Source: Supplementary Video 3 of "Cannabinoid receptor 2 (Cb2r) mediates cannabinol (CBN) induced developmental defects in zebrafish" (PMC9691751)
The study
The authors expose wild-type zebrafish embryos (Tubingen Longfin strain) to cannabinol (CBN), a breakdown product of THC, only during gastrulation (5.25 to 10.75 hours post fertilization), then return them to fresh egg water. They examine later development and use blockers of the cannabinoid receptors Cb1r and Cb2r to ask whether either receptor is involved.

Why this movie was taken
It is one of three recordings of cardiac activity: vehicle control (Video 1), 3 mg/L CBN (Video 2) and, here, 3 mg/L CBN together with 10 µM AM630, a Cb2r antagonist. One living embryo is filmed at 2 days post fertilization, at 10x magnification, in a single panel. The image is an unlabelled transmitted-light colour view; no fluorescent marker is described, so colours are not reporters. No clock, scale bar or labels are visible in the supplied frames, and the real frame interval is not stated. About half of the 897 frames are repeats.

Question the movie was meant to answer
What do the heart's form and beating look like in an embryo given CBN together with the Cb2r blocker?

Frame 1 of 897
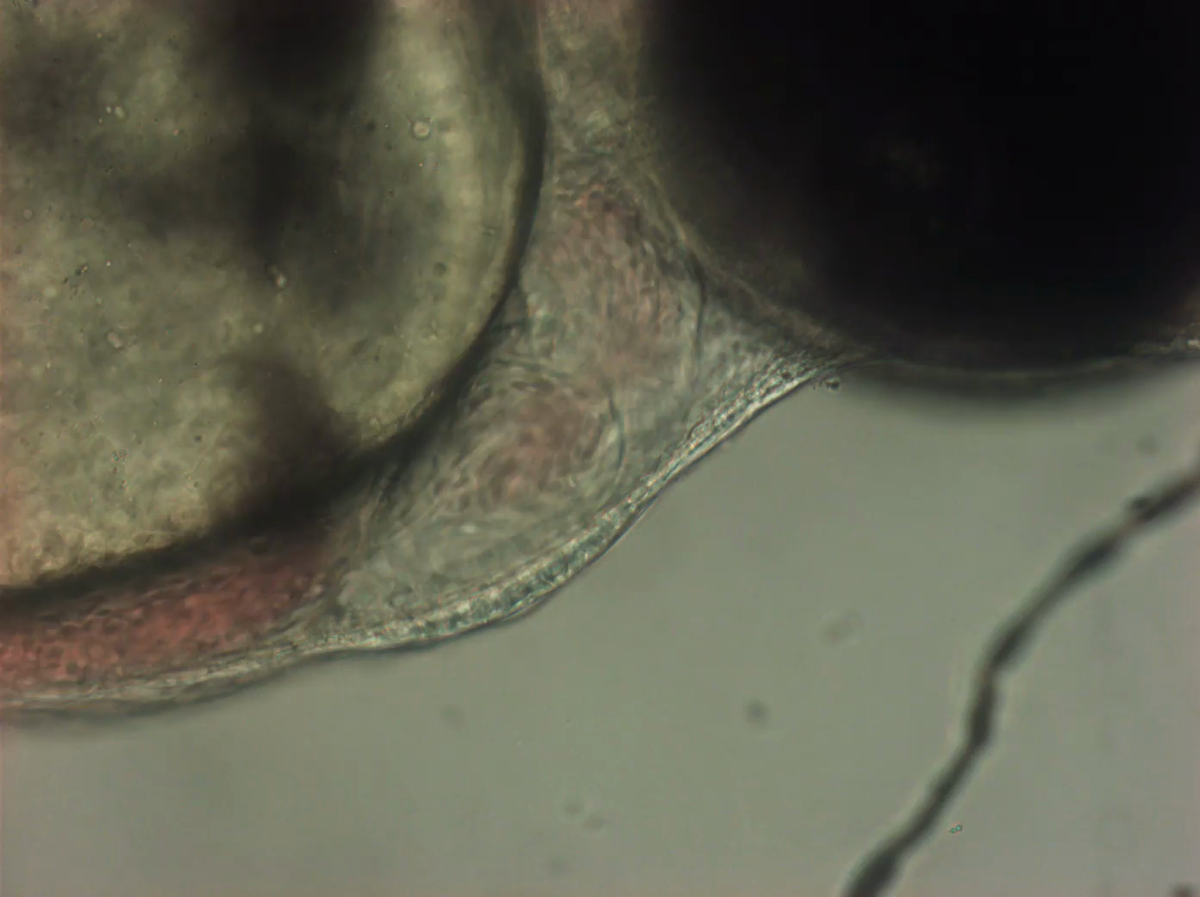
The embryonic heart lies in the pericardial cavity between the yolk and the pigmented eye. At 2 days in zebrafish, it is normally a looped, two-chambered tube. Venous blood crosses the yolk to the inflow pole, the thin-walled atrium fills and contracts, and the thicker ventricle then pushes blood through the outflow tract toward the gill arches and head. Pacemaker cells at the inflow start each beat, and slowed conduction at the atrioventricular canal makes the chambers contract in turn.

CBN was present only during gastrulation, when heart progenitors move inward and receive early patterning signals, so this heart reports a lasting developmental effect rather than acute drug action. AM630 asks whether blocking Cb2r changes that outcome.

Here haemoglobin-bearing cells pack the vein along the yolk, and weaker blood absorption marks two adjoining heart regions bounded by curved walls, so blood has reached the heart. These are probably the two chambers, but overlap in this view leaves their identities uncertain. The pericardial wall bulges only gently and the heart fills much of the cavity, without obvious gross swelling. One frame cannot show beat rate, rhythm or flow, and judging rescue needs the companion movies.

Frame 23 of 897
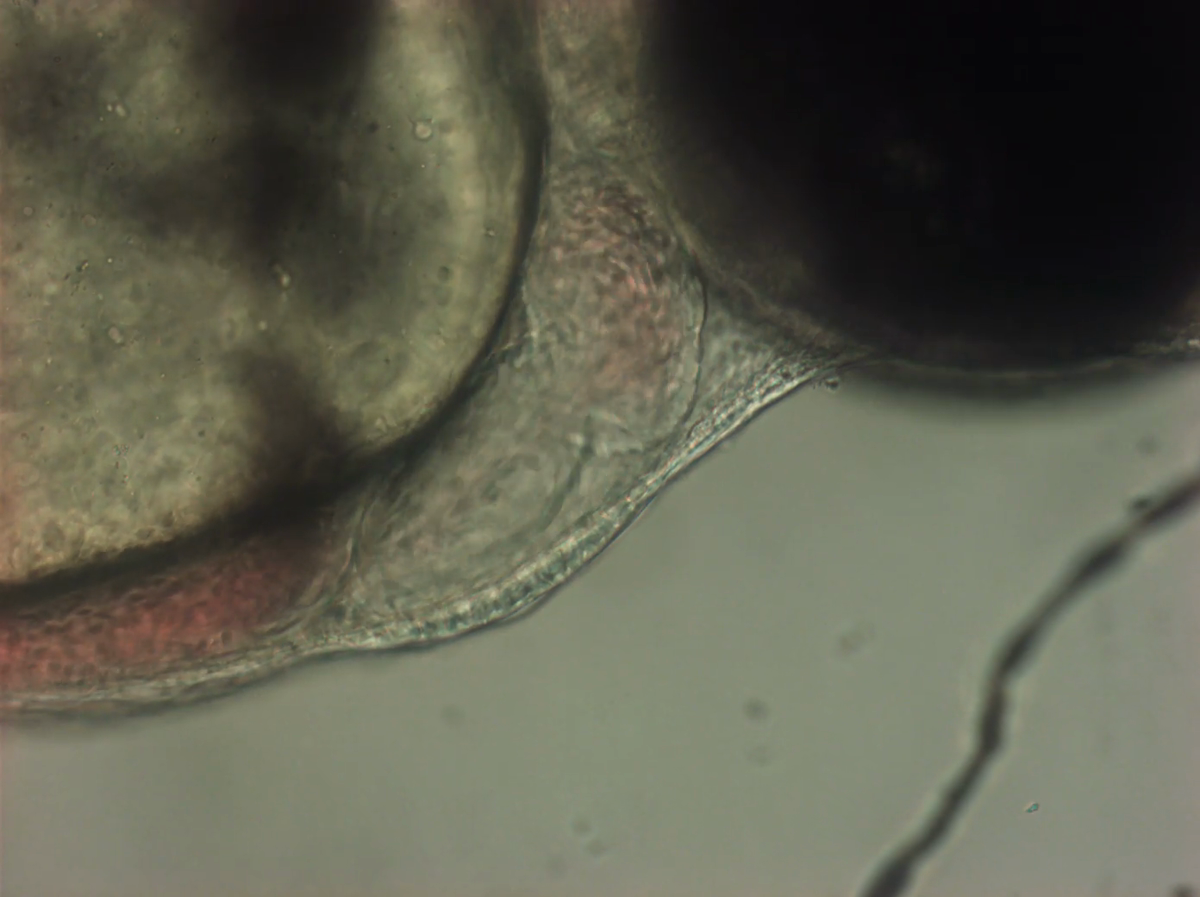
The heart completes about one coordinated beat, with blood passing in turn between two working chambers. The filling order now supports calling the chamber beside the yolk vein the atrium and the one nearer the eye the ventricle, settling the earlier uncertainty.

The atrium squeezes its blood into the ventricle, which swells, then the ventricle contracts until it is small and almost free of red cells while the atrium refills. Red cells reappear in the ventricle while the atrium is still full, suggesting some early, probably passive, filling as the myocardium relaxes. The atrium then contracts and becomes nearly clear by the current frame, leaving the ventricle distended.

This alternation implies that excitation reaches the ventricle after a delay at the atrioventricular canal. Both chambers empty well, so contractility looks substantial in this beat. Some backflow cannot be excluded, since individual cells cannot be followed across these frames. Without a frame interval, the rate remains unknown.

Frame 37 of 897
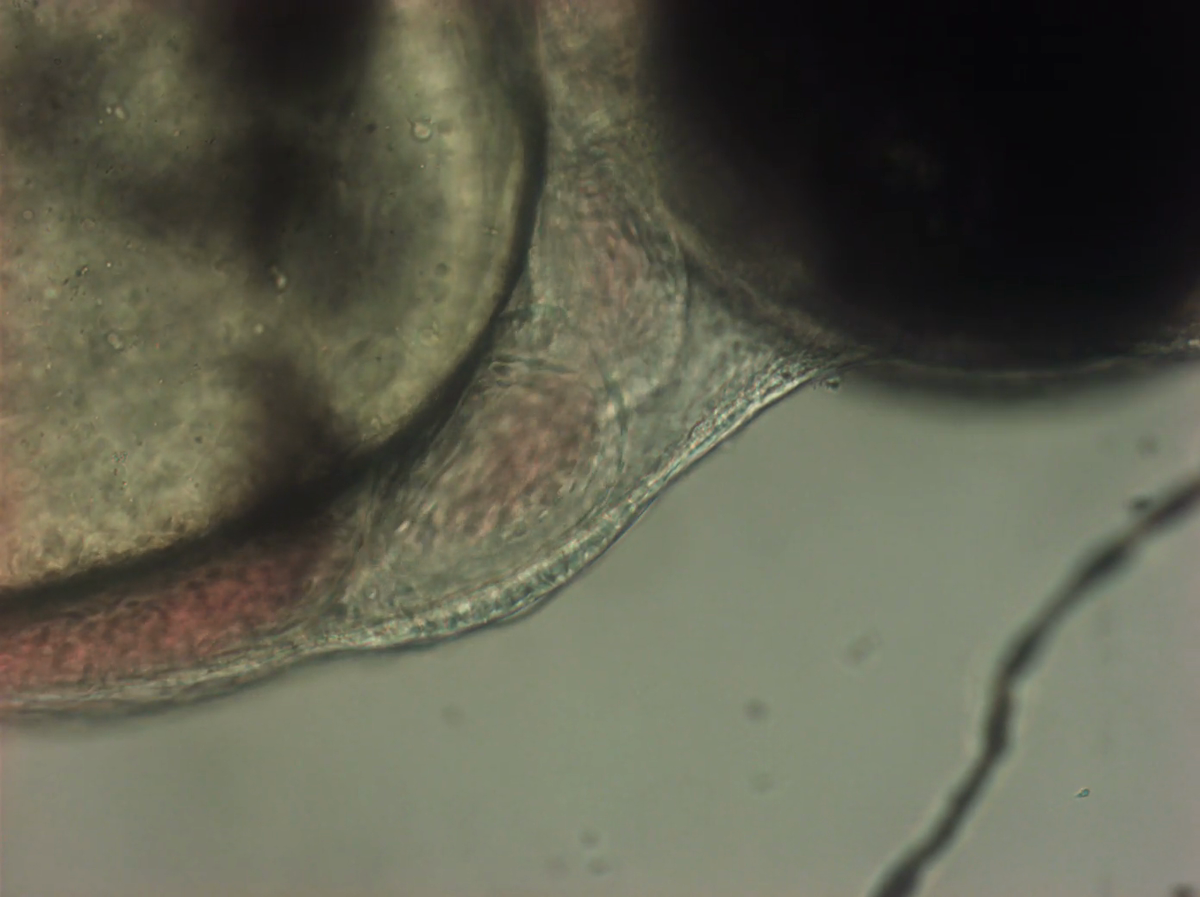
The heart repeats the same sequence in a second beat: the ventricle ejects while the atrium refills from the yolk vein, then the ventricle relaxes. Ventricular emptying and atrial filling overlap, so that when the ventricle is small and nearly clear the atrium is already packed with red cells. As the ventricle shortens, the atrioventricular junction shifts toward the outflow end and the atrium lengthens. This pull probably helps draw venous blood in, alongside venous pressure and the atrium's own relaxation.

Atrial filling then levels off, and red cells reappear in the ventricle before the atrium empties. The earlier reading of passive filling is now less secure: these cells lie toward the outflow side, with a paler gap between them and the atrial blood. Some may therefore be falling back from the outflow tract, which at this age typically lacks mature valves. The repeated order suggests conduction from atrium to ventricle is preserved across these beats, but two beats cannot establish a regular rhythm.

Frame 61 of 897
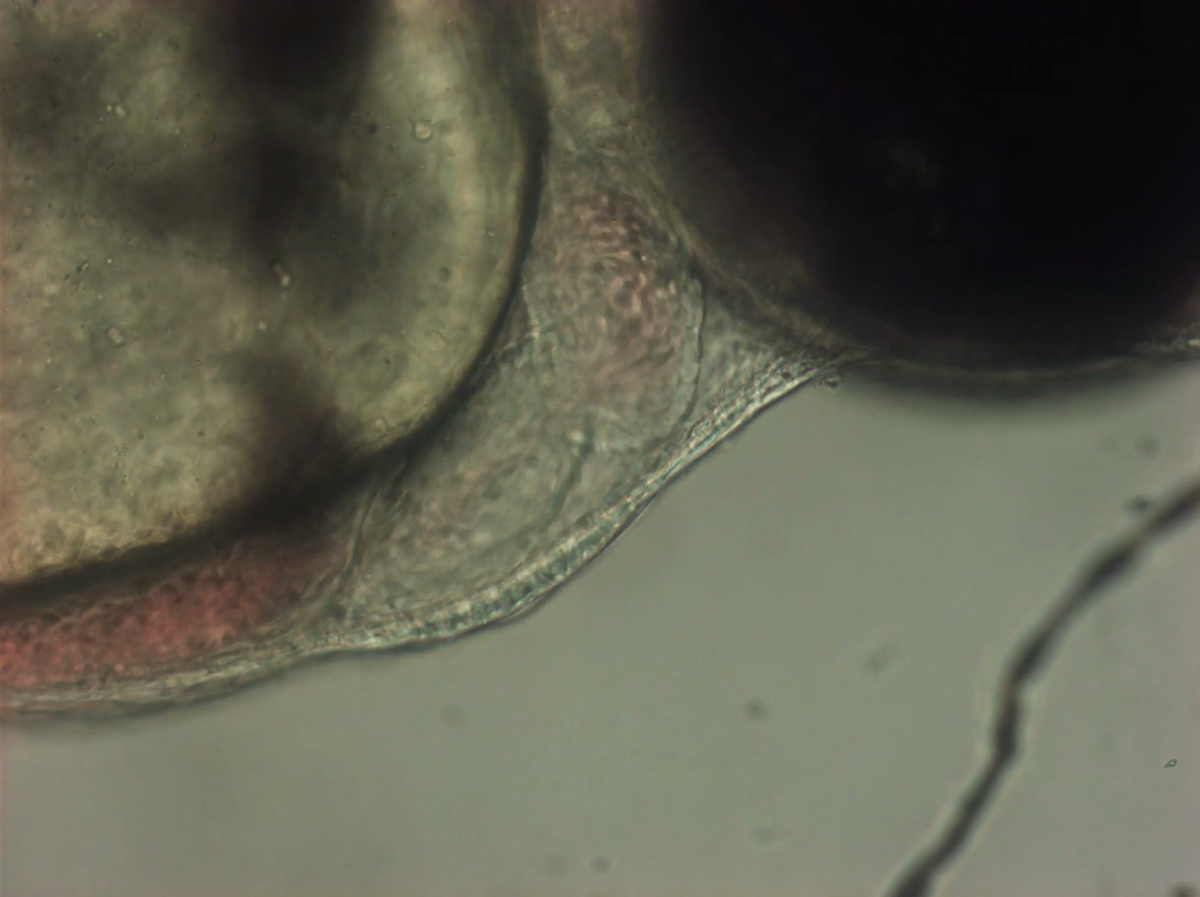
The heart completes another full beat, and its timing now looks steady. The atrium is nearly clear and the ventricle filled at frames 23, 41 and 61, so successive beats lie about 18 to 20 frames apart, within the sampling error. This supports a regular pacemaker with one-to-one conduction over this short stretch, though not a rate.

Atrial emptying is brisk, taking no more than about four frames, whereas the atrium holds blood for most of the cycle. Red cells return to the atrium while the ventricle is still ejecting. At frame 43 they enter as a streak in its inflow half, beside the yolk, while the end next to the canal is still pale; by 45 they reach the canal. That order points to venous inflow rather than backflow through the canal. Some regurgitation would not be surprising, because in other zebrafish embryos it is only diminishing at 40 to 50 hours and leaflets form days later [PMC3751826].

Red cells also reappear in the relaxing ventricle before the atrium empties, as in the previous beat. That repeat makes it a regular phase of the cycle, but their source remains unresolved.

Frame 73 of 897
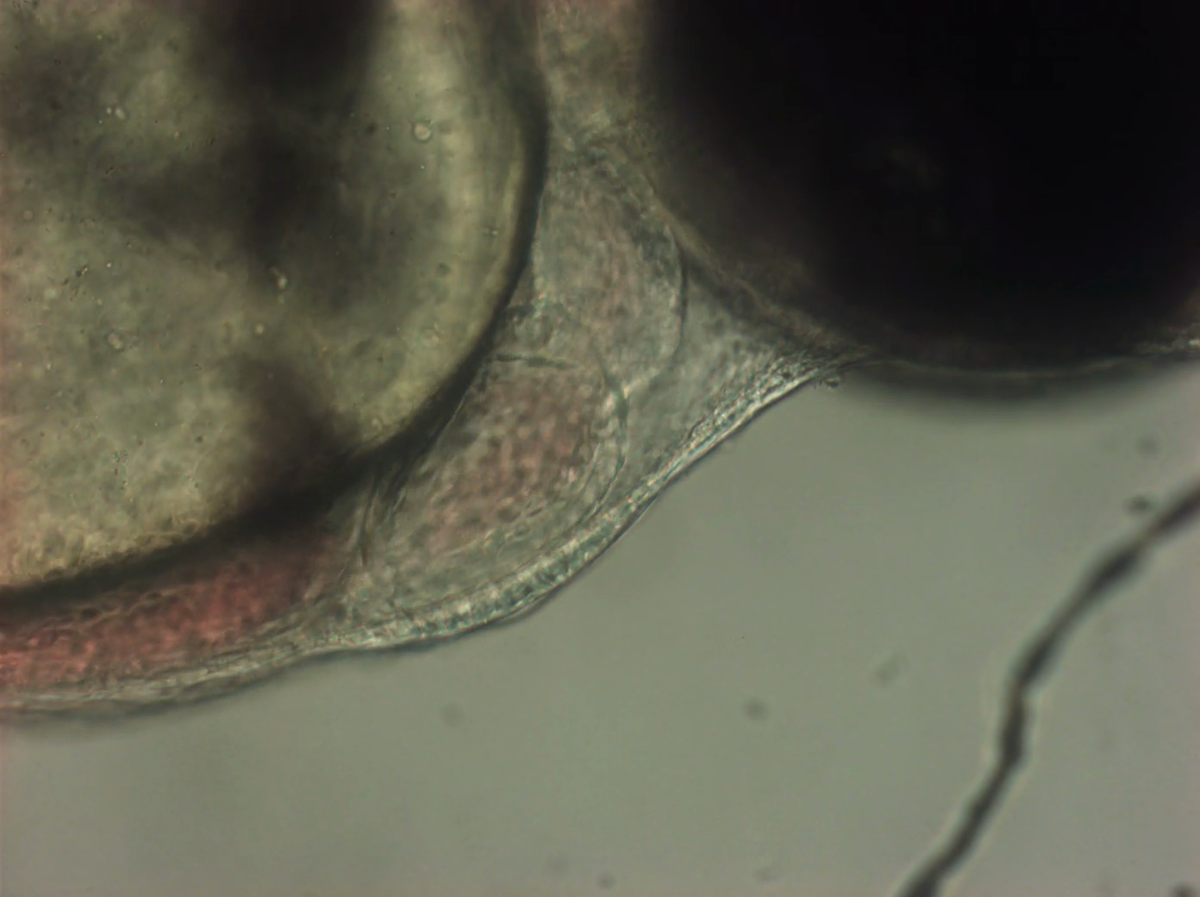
The heart has moved through ventricular systole into early relaxation, and the atrium is filled and waiting for its next contraction. The ventricle empties over roughly six to eight frames as its wall draws inward, then stays small and pale before faint red cells return by the current frame. Most atrial filling happens within the first four to six frames, during that ejection. Afterwards the cells resolve more clearly and mainly spread toward the inflow, which fits slower flow once the ventricle stops shortening.

A pale strip and a sharp transverse boundary lie between the atrial blood and the ventricle while the red cells reappear. This modestly favours return from the outflow tract over early filling from the atrium, although the canal may open outside the focal plane. The pale margin around the atrial blood may include cardiac jelly, or simply cell-poor plasma.

The phase reached here fits the earlier rhythm, with no skipped ventricular response.

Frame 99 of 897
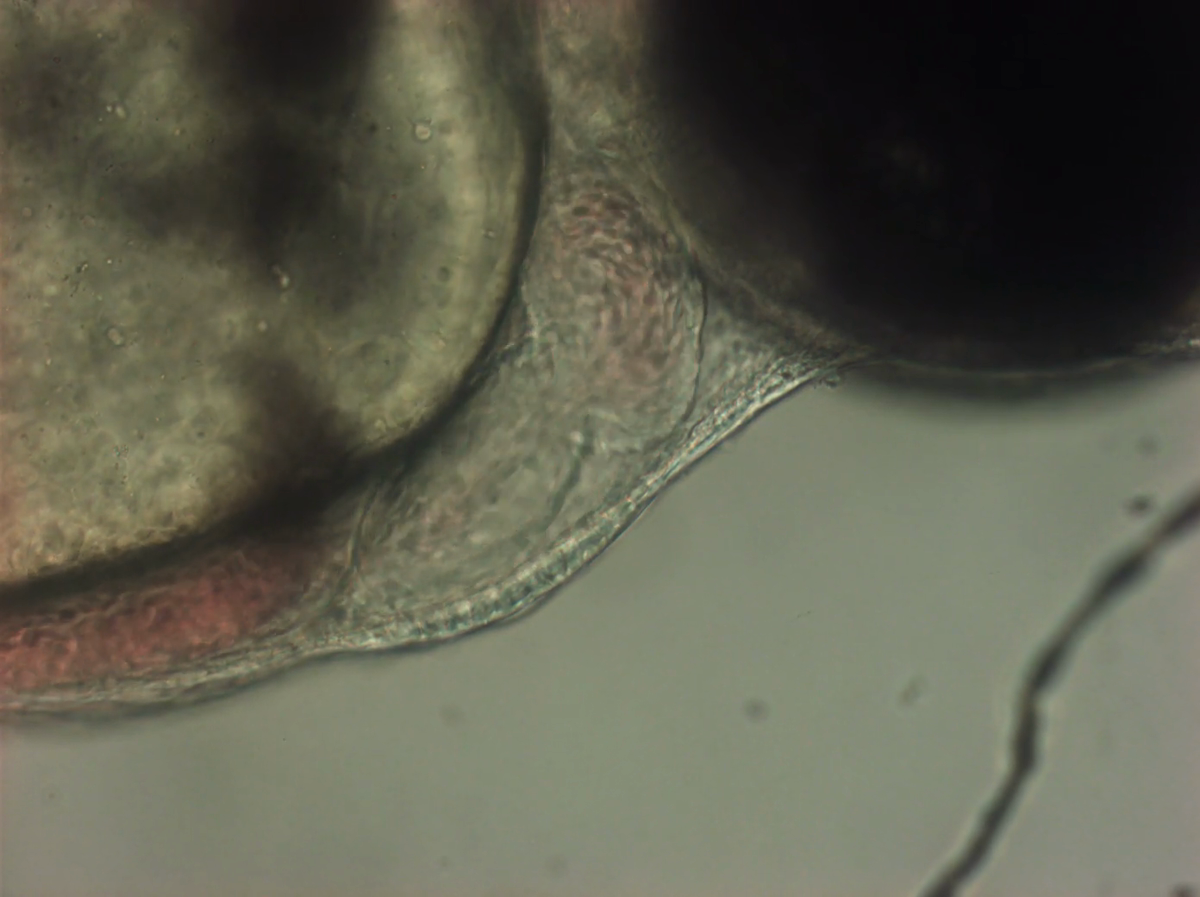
The heart finishes one beat and runs through another, keeping its atrium-then-ventricle order. The ventricle is filled and the atrium nearly clear again at the current frame, 38 frames after frame 61 with one intervening beat, so the cycle still averages about 19 frames. That fits steady pacing with each atrial beat conducted.

In the first contraction the atrium's inflow end clears while blood remains beside the atrioventricular canal. This suggests the squeeze travels from inflow to canal, as expected if excitation starts at the venous pole and spreads through coupled atrial myocytes.

When the atrium next begins to refill, its red cells form a streak toward the inflow, separated from the canal by a paler zone while the ventricle is still full. This repeats the inflow-first refilling of the earlier beat and again favours venous entry, though minor regurgitation remains possible. Before the second emptying, atrial cells blur into streaks as the ventricle regains blood, so forward flow probably contributes to that refilling alongside any return from the outflow.

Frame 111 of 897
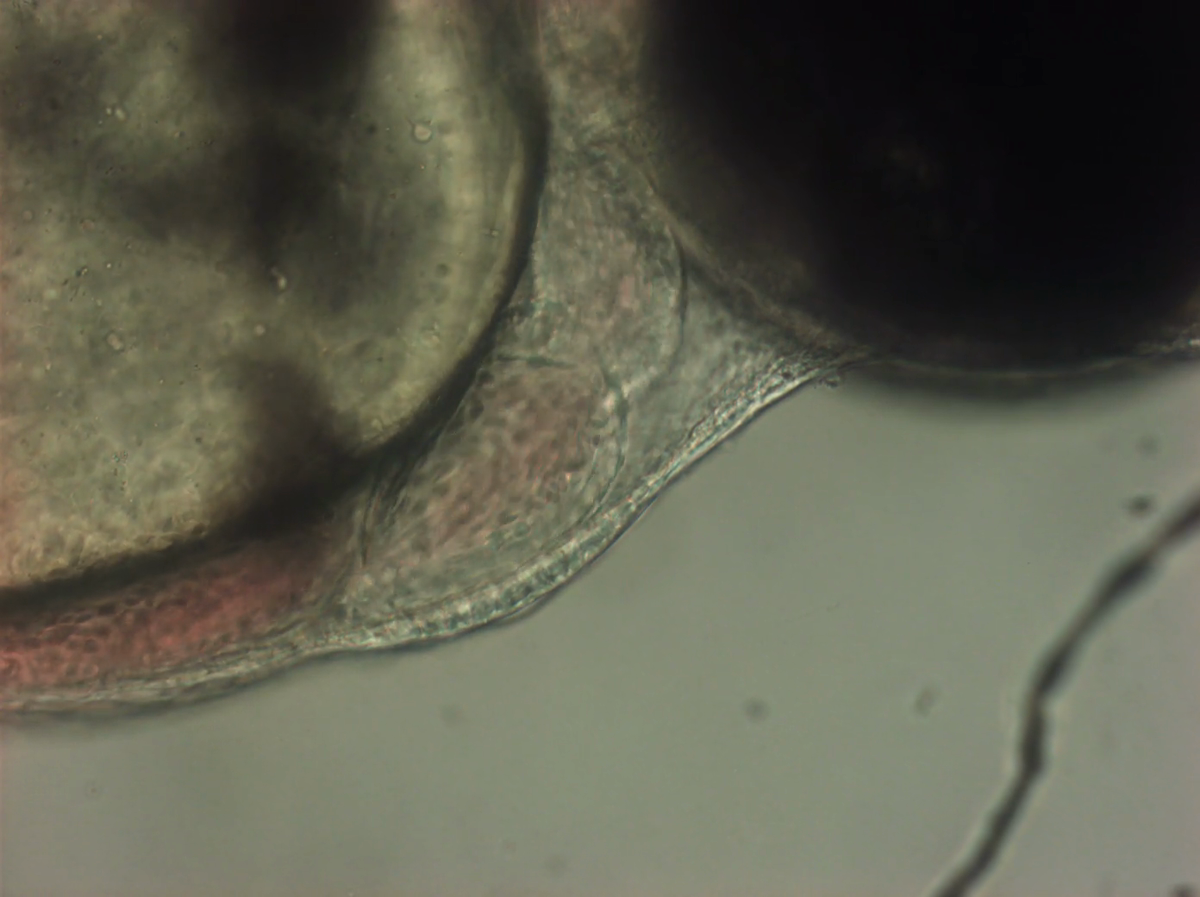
The heart runs through another ventricular systole into early relaxation, and this beat shows more clearly where the atrium's blood comes from. As the ventricle ejects and its wall draws inward, red cells gather in the atrium, first as a streak in its inflow half and then up to the canal. Near the end of ejection, individual cells form a trail linking the mouth of the yolk vein to the atrial blood. Both observations support venous return as the main source, although a small regurgitant contribution cannot be excluded.

The ventricle is small and nearly clear by frames 107 to 109, then regains faint red cells along its outer side by the current frame. The atrium is still full and has not visibly contracted, so this refilling precedes atrial systole. A boundary still separates the two pools, leaving outflow return and early forward filling both possible.

The heart reaches the same phase as at frame 73, two cycles earlier, consistent with steady pacing and no dropped ventricular beat.

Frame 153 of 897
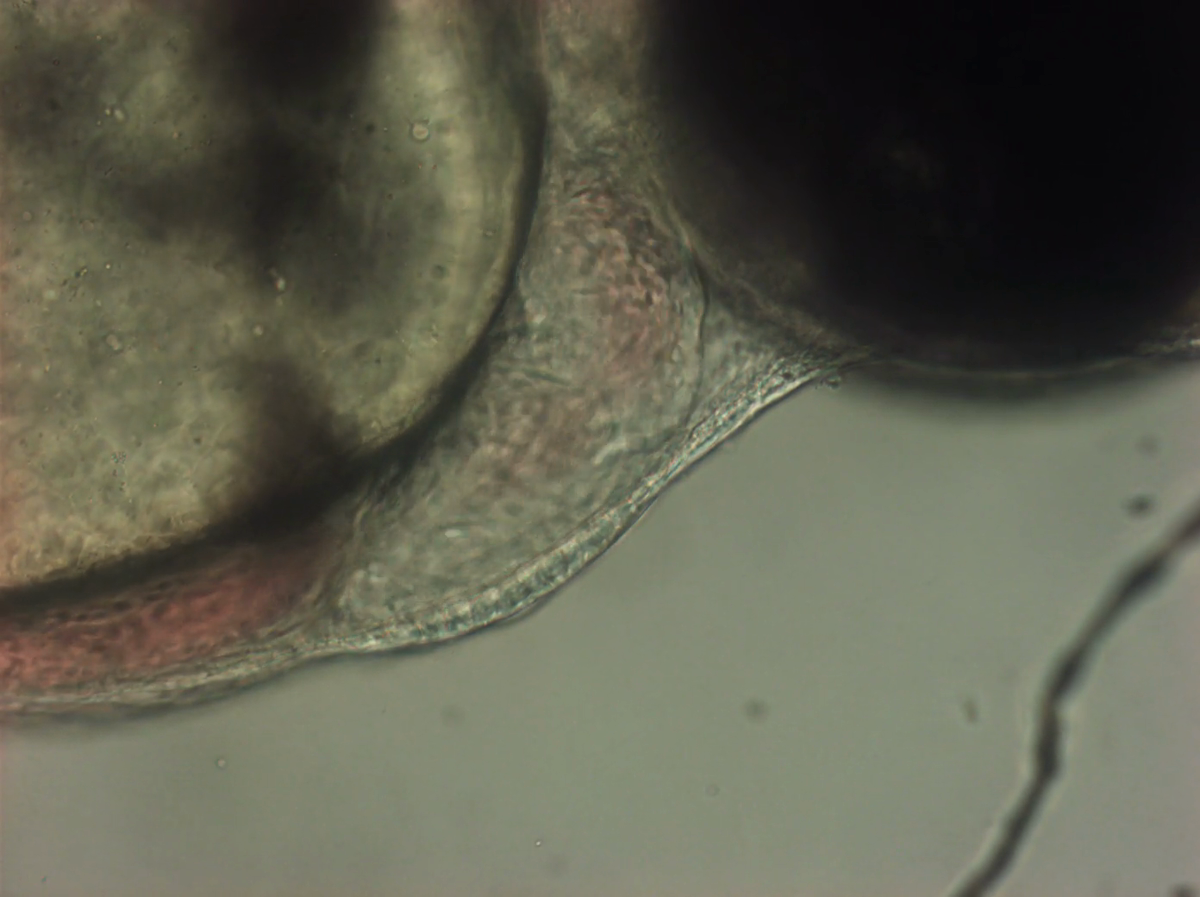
The heart runs through two ventricular ejections, and the current frame catches the atrium partway through its next contraction. The atrium's inflow end is already pale while red cells remain near the canal and continue into the filling ventricle with no sharp boundary between the two pools. This repeats the emptying from inflow toward canal seen earlier, and fits excitation spreading from the venous pole.

The transverse boundary present at frame 111 has gone, so it probably marks the narrowed atrioventricular canal, which opens as atrial pressure rises. Because the open canal can be seen in this view, the idea that early filling passes unseen outside the focal plane is weaker. Outflow return therefore gains modest support for the first red cells in the relaxing ventricle, though it remains unproven.

The ventricle is filled at frame 118 and emptied at 125 and 146, matching the roughly 19-frame cycle without a missed response. Both chambers still clear well, and the pericardial cavity shows no visible swelling.

